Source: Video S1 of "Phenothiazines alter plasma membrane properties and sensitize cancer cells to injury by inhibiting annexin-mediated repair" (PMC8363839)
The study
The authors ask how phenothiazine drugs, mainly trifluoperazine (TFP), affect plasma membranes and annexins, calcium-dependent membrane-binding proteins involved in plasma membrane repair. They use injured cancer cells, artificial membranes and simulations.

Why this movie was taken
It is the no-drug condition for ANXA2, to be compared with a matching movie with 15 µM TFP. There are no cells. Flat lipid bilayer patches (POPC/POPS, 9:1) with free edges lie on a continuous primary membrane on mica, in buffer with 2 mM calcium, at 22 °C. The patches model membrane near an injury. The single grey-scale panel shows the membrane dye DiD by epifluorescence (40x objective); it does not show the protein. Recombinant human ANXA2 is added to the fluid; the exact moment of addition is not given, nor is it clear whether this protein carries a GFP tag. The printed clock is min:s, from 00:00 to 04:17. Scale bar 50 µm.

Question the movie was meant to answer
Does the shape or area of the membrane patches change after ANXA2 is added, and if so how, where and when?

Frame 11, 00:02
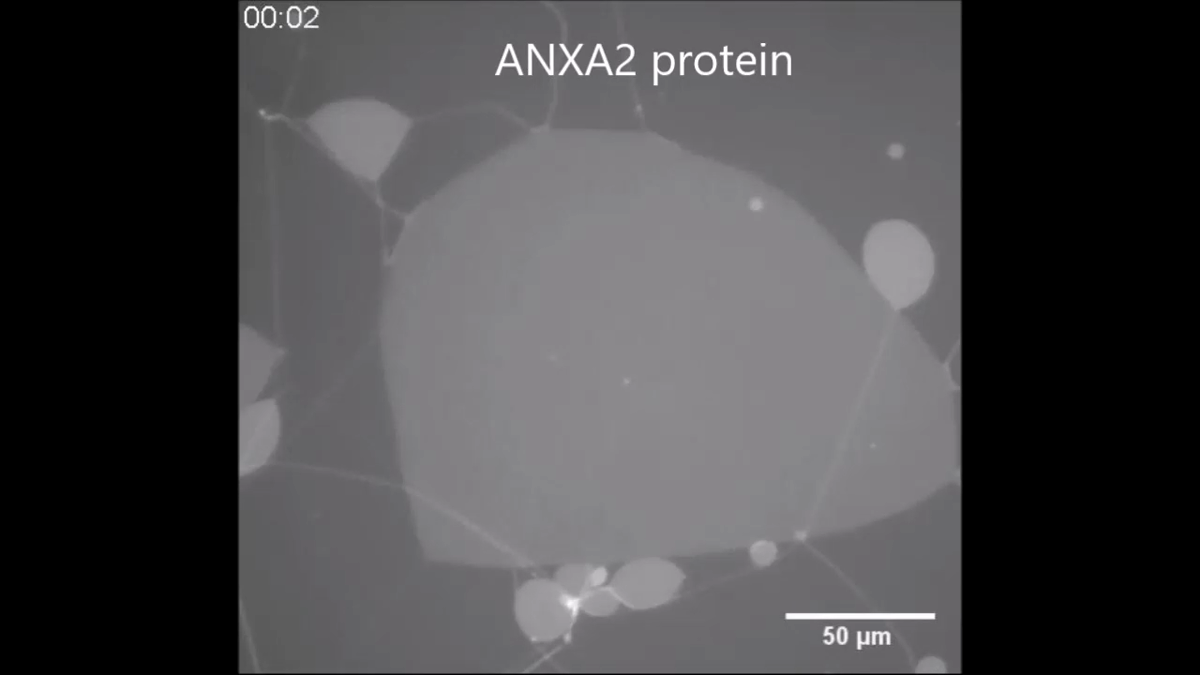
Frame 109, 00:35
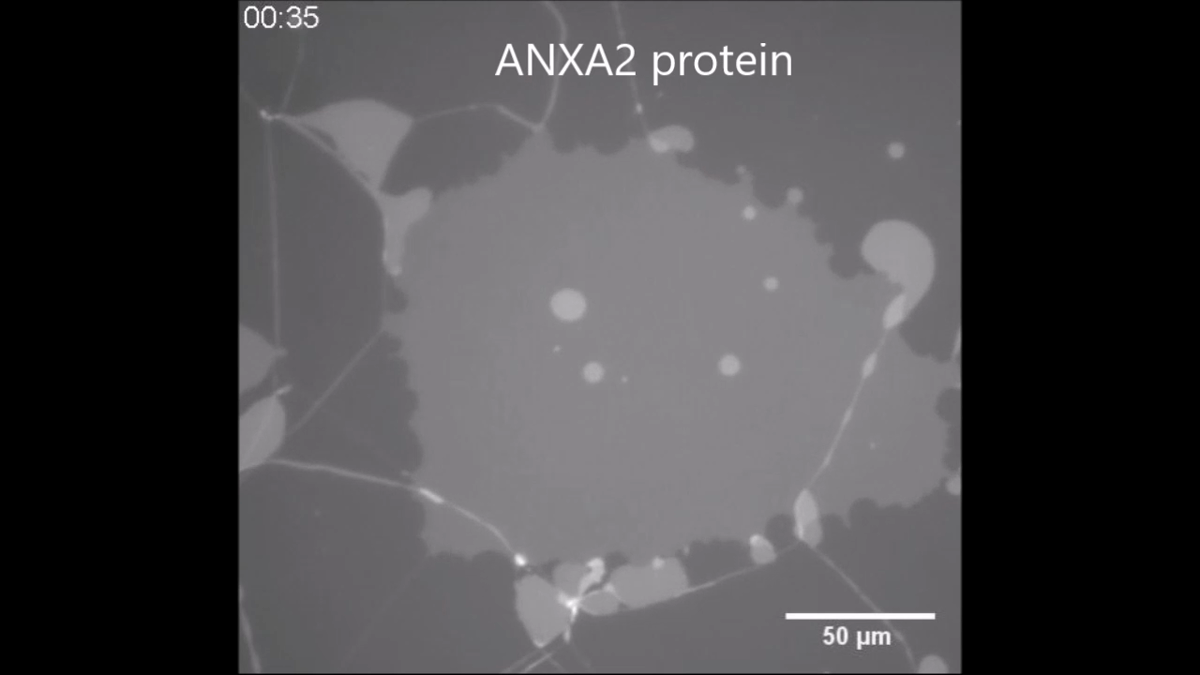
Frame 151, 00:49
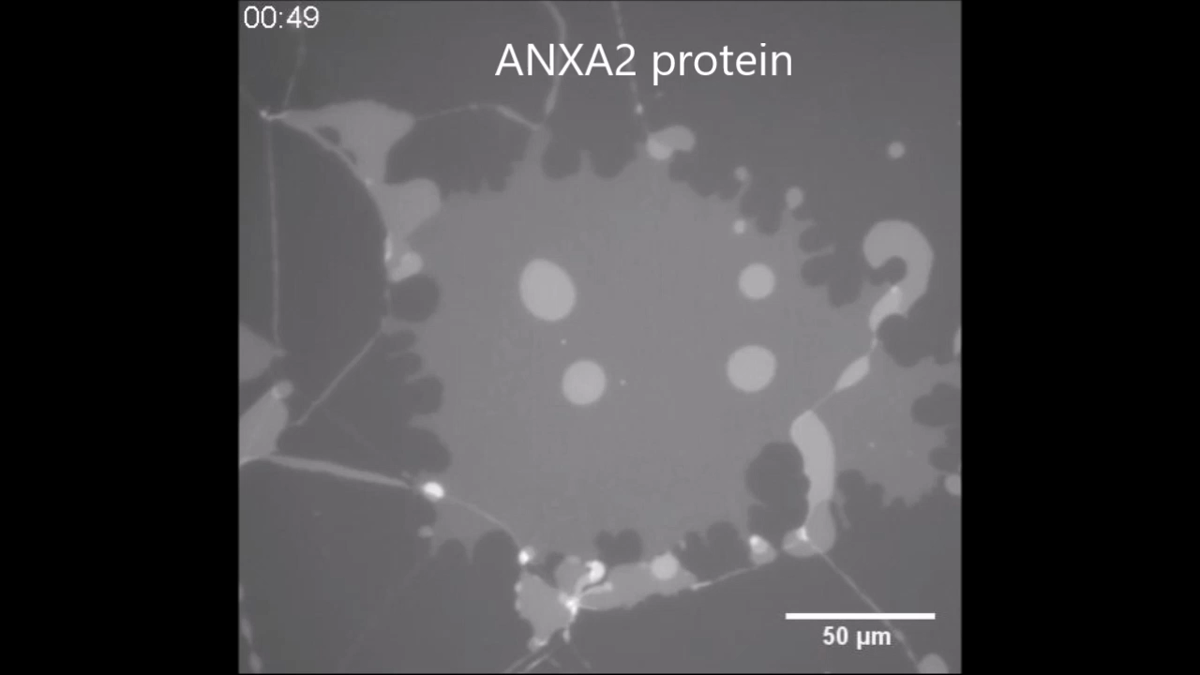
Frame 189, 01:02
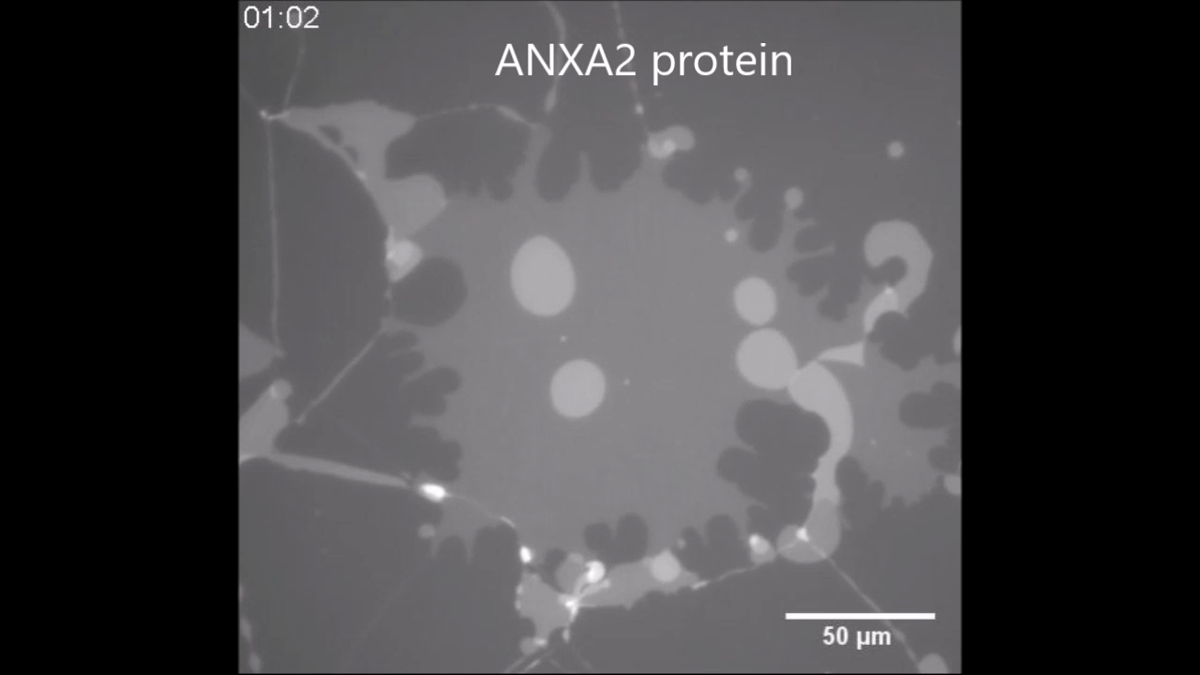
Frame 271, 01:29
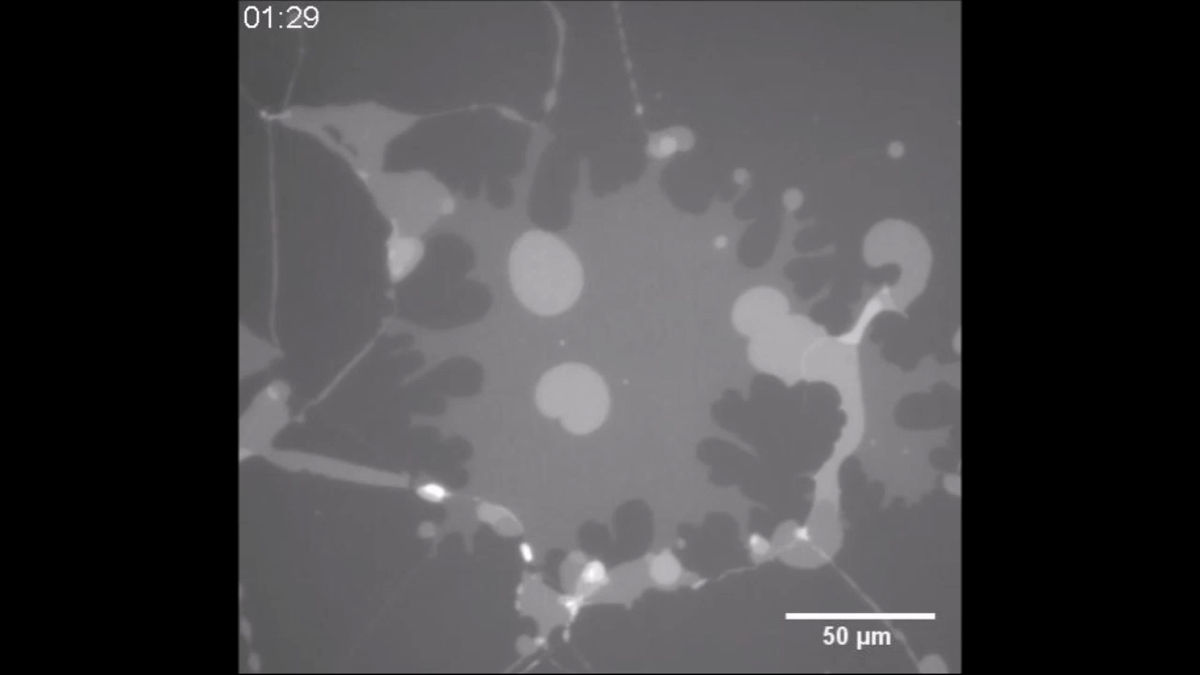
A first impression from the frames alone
The retreating edge scallops all round, then coarsens into tip-splitting, petal-like bays. By 00:35 the perimeter carries many small scallops of similar size. By 01:29 there are fewer, larger bays with split tips. Repeated size and splitting on all sides look like an instability that selects a length scale, as in viscous fingering or dewetting, rather than only random pinning. The thin water layer below the patch, or a stiff ANXA2-coated rim, could supply the resistance; this is inference.

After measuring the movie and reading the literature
Shrinking membrane edge breaks into widening, splitting lobes
In the one drug-free annexin A2 membrane patch filmed, the smooth edge did not pull back evenly as the patch shrank but broke into rounded bays that widened, some splitting at their tips, with thin strips of membrane left between them.

This rests on one patch, and no condition that would test a cause was varied. What follows is a firm description and a tentative explanation.

Before ANXA2 acts, the patch outline is smooth and still. At about 22-25 s it begins to shrink, losing a third of its area by 93 s. The sheet slides rather than simply eroding at its rim: a bright spot within it travels 17.9 µm while one outside moves 0.5 µm. Bright multilayer blebs grow, and total dye falls only 8% by 01:29. The same laboratory had described material being pulled into blebs while the edge retracts.

The edge does not follow evenly. All 7 measured segments were retreating by 30-36 s, and at 36 s there were 23 bays on 303 µm of edge, median spacing 11.6 µm. Lobes widened from 5.6 to about 12 µm. In one crop 2 of 6 bays clearly split at the tip, and thin strips stayed behind. Near 90 s, as shrinkage stalled, the pattern almost froze.

Two parts of the first description need softening. The scallops are not of one size: their scatter equals that of random points kept 5-7 µm apart. Nor do they become much fewer: 23 bays become 18, and lobes stay at 32-39.

Is it an instability? Only partly supported. Tip-splitting and widening suggest fingering. But growth was slightly above the limit for a simple drag-limited front at 8-16 µm in 10 of 10 early frames, and clearly above it at 16-30 µm. Roughness also kept a nearly constant ratio to mean retreat. Both point to uneven pull, patchy drag or attachments. Fixed pins alone are not favoured either: tips at 25 s match 3 of 21 later tips, no better than chance, although early tips are near noise; marks inside the edge do not predict tips (p=0.63), those outside do so marginally (p=0.057). ANXA2 bridges formed during retreat remain possible; the protein is not imaged.

With TFP the patch showed no net retreat and no fingers, so it cannot separate an edge effect from absence of shrinkage. ANXA4 edges roll, with bright rims.

The paper shows the lobed edge in Fig. 3B but plots only area; its 01:30 and 02:40 panels appear out of order. Floral ruptures in stacked bilayers, with pinned strips and a fingering analogy, are published. What is new is their likeness at the outer edge of one protein-driven, retreating patch.

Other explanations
1) Pre-existing pins or patchy drag set the pattern: about 25%. For: constant roughness/retreat ratio; growth above the Darcy limit; at 36 s the 10th percentile of retreat is 0.56 µm and the 90th 7.7 µm; tips lag (median 1.0 against 4.4 µm for bays); some strips end at knobs or tube junctions; marginal excess of outside features at tips, p=0.057. Against: 3 of 21 final (50 s) tips are matched by tips at 25 s (null 0.16), rising to 12 of 21 at 33 s and 14 of 21 at 36 s, but early tips are near noise and their repeatability was not checked; no excess of features inside the edge, p=0.63.
2) New ANXA2 bridges pin the patch during retreat: about 20%; can coexist with the best explanation. For: late appearance of stable tips, bridging by ANXA2 in the literature (abstract). Untested: no protein channel in the movie.
3) Stiff coated rim or edge rolling: about 9%. Against: no bright rim along ANXA2 bays, unlike ANXA4; an unrolled protein-stiffened rim would be invisible here.
4) Imaging or segmentation artefact: about 1%; visible by eye, drift 0.5 µm.

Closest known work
Nearest: PMC5102442 (opened by keyword): floral and fractal ruptures in the upper of two stacked bilayers, attributed to Ca2+ pinning, with strips left at pinned points and an existing analogy to viscous fingering. Same: stacked-bilayer geometry, lobed bays, strips, analogy. Differs: interior pores in a spreading film, no protein.
PMC6037701 (opened): same lab and assay; ANXA2 patches bleb at defects, material is pulled in and the outer edge retracts. Same: the driving flow. Differs: passages read contain no lobe, spacing or splitting analysis; its figures could not be viewed.
PMC9800579 (opened by keyword): ANXA1/A2 as free-edge crosslinkers, "blebbing of membrane patch edges"; no fingering in passages read.
PMC6168566 (abstract only): ANXA2 bridges membranes. PMC8219408 (abstract only): peptide-induced fractal ruptures resembling viscous instabilities.
Left as new: the measured lobing, widening and tip-splitting of the outer edge of one ANXA2-driven retreating patch.

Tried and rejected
Sharp wavelength: not supported; CV 0.45 fits random points with 5-7 µm exclusion. Strong loss of bays: not supported; 23 to 18, while lobe width doubles. Pure Darcy instability: nominal growth limit exceeded in two of three wavelength bands. Faster retreat near blebs: no relation, only 7 segments. Visible defects at tips: p=0.63 inside, p=0.057 outside. Drift or passing glow: rejected. ANXA2+TFP comparison: no net retreat, so absence of fingers is uninformative about the edge itself. Not done: threshold sweep, whole-edge count of splits, repeatability of earliest tips (call budget spent).

